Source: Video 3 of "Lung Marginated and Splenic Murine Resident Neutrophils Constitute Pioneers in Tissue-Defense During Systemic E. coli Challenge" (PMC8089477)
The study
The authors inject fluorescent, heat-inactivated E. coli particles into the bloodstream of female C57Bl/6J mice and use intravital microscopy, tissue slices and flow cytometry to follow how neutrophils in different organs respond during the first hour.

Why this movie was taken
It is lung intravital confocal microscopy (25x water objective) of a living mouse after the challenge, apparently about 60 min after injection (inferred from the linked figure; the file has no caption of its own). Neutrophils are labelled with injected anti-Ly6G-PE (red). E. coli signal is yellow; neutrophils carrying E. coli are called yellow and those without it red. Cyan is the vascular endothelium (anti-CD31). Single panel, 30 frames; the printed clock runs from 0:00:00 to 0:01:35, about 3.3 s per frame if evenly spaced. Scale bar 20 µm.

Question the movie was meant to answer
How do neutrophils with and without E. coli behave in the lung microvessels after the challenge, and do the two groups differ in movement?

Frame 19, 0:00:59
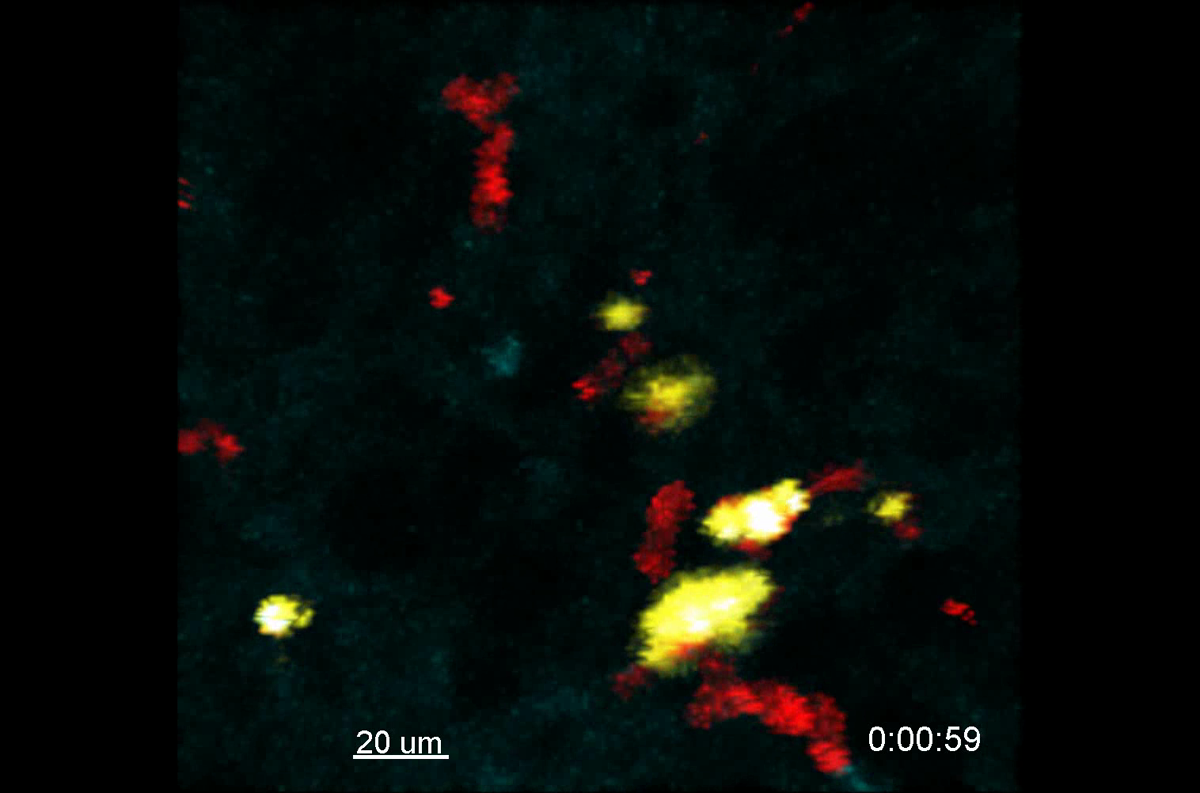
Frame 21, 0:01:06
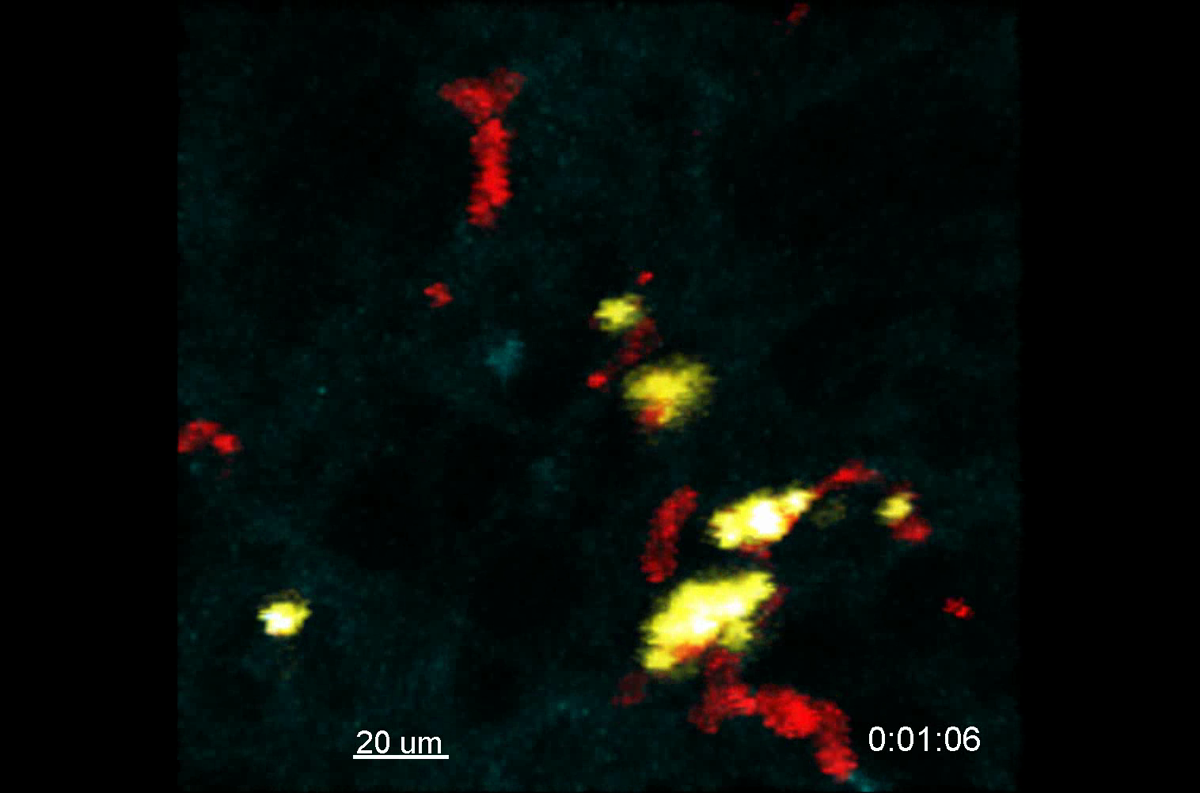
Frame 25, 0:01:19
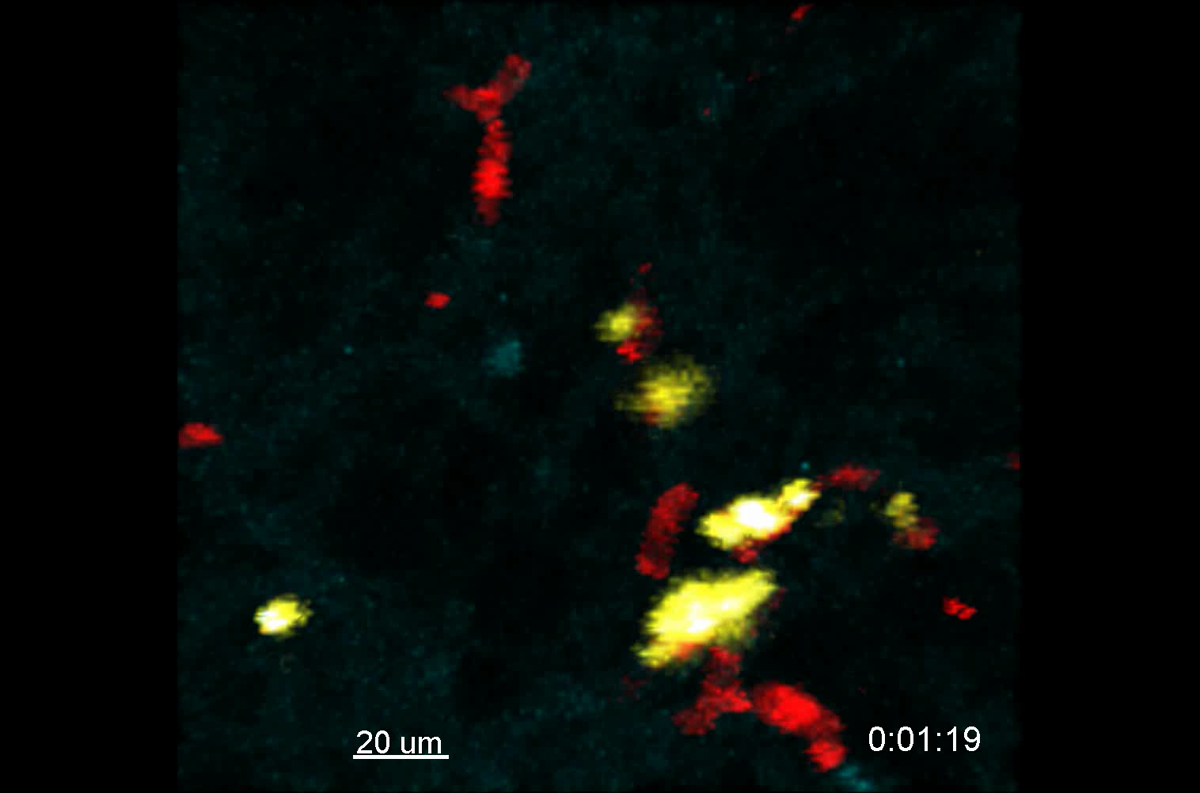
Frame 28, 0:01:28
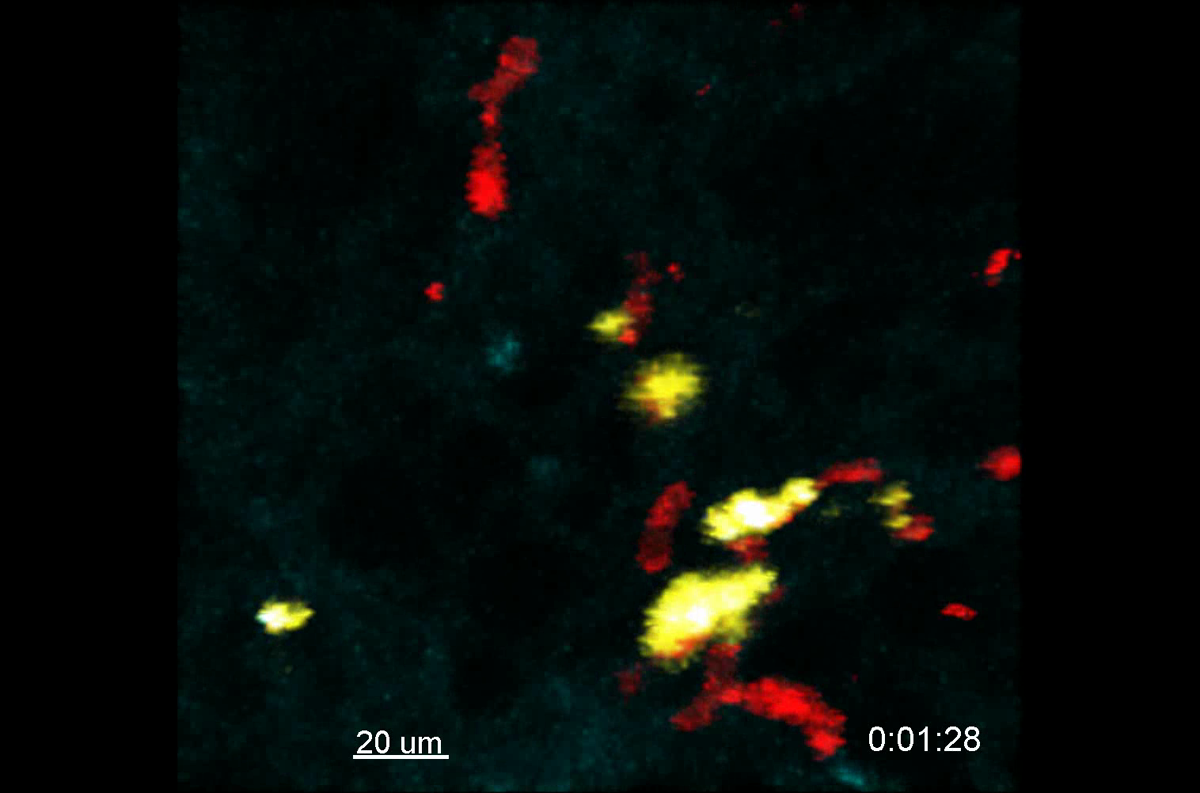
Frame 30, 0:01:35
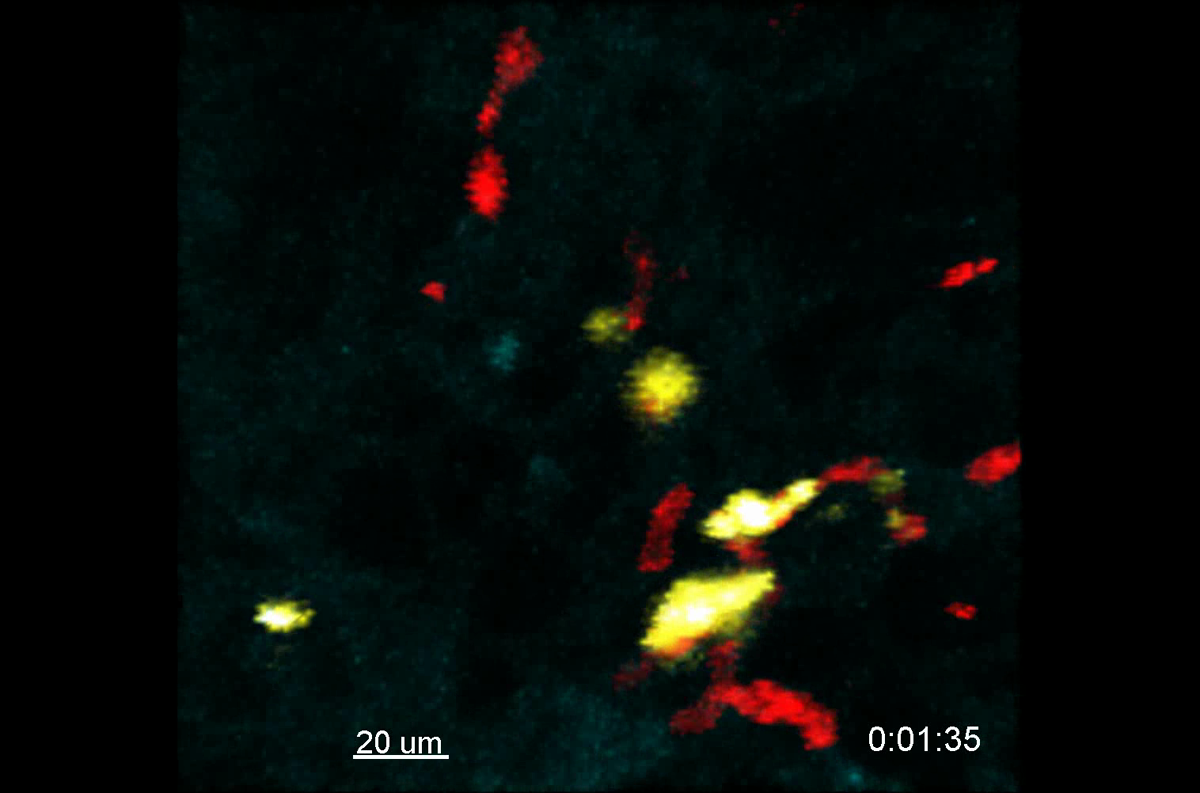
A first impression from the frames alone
Bacterial cargo divides, and one part ends up back at the neighbouring Ly6G bridge. The frames show one deposit at the tip elongating and pinching into two lobes. The outer lobe stays with the advancing Ly6G-positive body, while the inner lobe shifts back and meets the re-extending bridge by the last frames. A neutrophil that had fully engulfed one cargo would be expected to carry all of it forward. Inference: surface-bound bacteria may be pulled between two neutrophils, a rear membrane fragment carrying bacteria may be shed and picked up, or two carriers that overlapped may have parted. Transfer of bacteria between live neutrophils in a lung capillary would be notable. No cell boundary is visible, so one stretched cell remains possible.

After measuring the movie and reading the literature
A bacterial clump splits beside lung neutrophils
In a living mouse lung, one small clump of labelled E. coli (1 of 7 bacterial objects followed) separates into two pieces within about 15 seconds, one staying by a neutrophil-marked body and the other sliding back about 5 µm to a neighbouring neutrophil strand, but the film cannot show whether any bacteria changed owner.

First, what could not be tested: who owns the bacteria. All neutrophils carry one colour, depth is not shown, and the film ends on contact. One measurement also came out against the idea of a single cargo dividing: the clump's total signal rose more than threefold and then halved while an isolated deposit stayed level, so material was probably passing through the optical plane.

What is seen is one event. Neutrophils in lung capillaries stretch and neck, and here a small E. coli clump sits at the end of a red Ly6G strand beside a second red body. From frame 26 to 30 the clump becomes two lobes, 4.8 to about 9 µm apart, with a valley falling from 120 to 13 grey levels. Of 7 bacterial objects given the same test, only this one shows a valley that deepens over five frames. The test does throw single-frame false splits, 5 of 30 frames in an immobile deposit, so I withdraw the earlier hints of two parts in frames 6 and 10. The inner lobe moves about 5 µm, beyond the 0.4 µm jitter of that deposit; the outer lobe hardly moves. The strand's gap closes from 4.0 to 0 µm. The outer body is not advancing, as the first reader wrote, but drifts slightly back.

The likeliest account, by a modest margin, is bacteria on or in stretched neutrophil material pulled apart around a bend. Red exceeds green between the lobes by 35-44 levels in frames 26-28, against a median of -12 on the rim of the isolated deposit. Spill from neighbouring red cells could also do this, with values up to 57 near another deposit. Two carriers crossing at different depths is nearly as likely. Sharing between two neutrophils has only contact in its favour, and I put it at about 10%.

Elsewhere, a yellow mass in the spleen movie also becomes two, with the same doubt; return to a neighbouring strand is seen in 0 of 3 other movies.

The source paper prints the sequence in Figure 2D without remark and calls bacteria-carrying neutrophils static. Its last panel, probably the next frame with a misprinted clock, still shows the inner lobe at the strand tip. Neutrophil-to-neutrophil passage by drop-off is described in zebrafish, and stretching in lung capillaries is known. What is left as new is one ambiguous case in a mouse lung vessel. Cells in several colours, z-stacks and an outside-only bacterial stain would settle it.

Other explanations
(1) Two carriers or clusters at different depths that overlapped and parted, about 35%. For: total signal rose over threefold from frame 6 to frame 26 and halved by frame 30 while an isolated deposit did not. Against: one compact peak through most of frames 11-25; red excess between lobes.
(2) Real redistribution between two neutrophils (shared surface-bound bacteria, or a shed rear fragment picked up), about 10%. For: bridge gap closes 4.0 to 0 µm; inner lobe joins the bridge component in frame 30; Figure 2D's last panel still shows it at the bridge tip. Against: contact in one or two frames, no joint movement afterwards, no ownership mark.
(3) Cluster stuck to endothelium or shifted by flow or breathing, about 6%. For: endothelial capture is reported. Against: landmarks do not move likewise.
(4) Drift, splicing, bleaching or compression alone, about 1%.

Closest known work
Nearest opened: PMC6746390 (passages read). Zebrafish neutrophils pass fungal spores to macrophages through tethers; its S5A figure and S7A movie are described as neutrophil-to-neutrophil transfer by drop-off and re-uptake. Same: cargo leaving one phagocyte for another, drawn-out tethers. Differs: fungus, zebrafish, cell types in different colours, 3D; here transfer is not shown. Left as new: only the place (E. coli, mouse lung vessel) and a clump dividing, in one event.
PMC13419584 (preprint, passages read): neutrophils in mouse lung capillaries stop, elongate and contract and associate with bacteria. Same: the stretching. Differs: no cargo splitting in the passages read.
PMC4786427 (abstract only): live Francisella and Salmonella move between macrophages by trogocytosis.
PMC7806483 (abstract only): neutrophils leave membrane trails; bears on the shed-fragment version.
PMC6734394 (abstract only): Cryptococcus released from neutrophils in brain vessels.
PMC8089477: source paper, opened.

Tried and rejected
Tests the transfer claim needs that cannot be run here: cell boundaries (one colour only), depth, inside/outside stain, and whether lobe and strand later move together (film ends). 
Drift, repeated frames, bleaching: rejected. 
Mass balance between lobes: failed, signal not conserved. 
Early double peaks as evidence of a compound clump: withdrawn after the control gave 5 of 30 false hits. 
Red connectivity as proof of one cell: rejected, since yellow contains red and neighbours spill. 
The valley profile and continuity columns of a check were misplaced and are replaced by a check. 
Automatic split calls in Video 4 (19) are mostly one dim object breaking into specks; only the event seen in a check is kept.

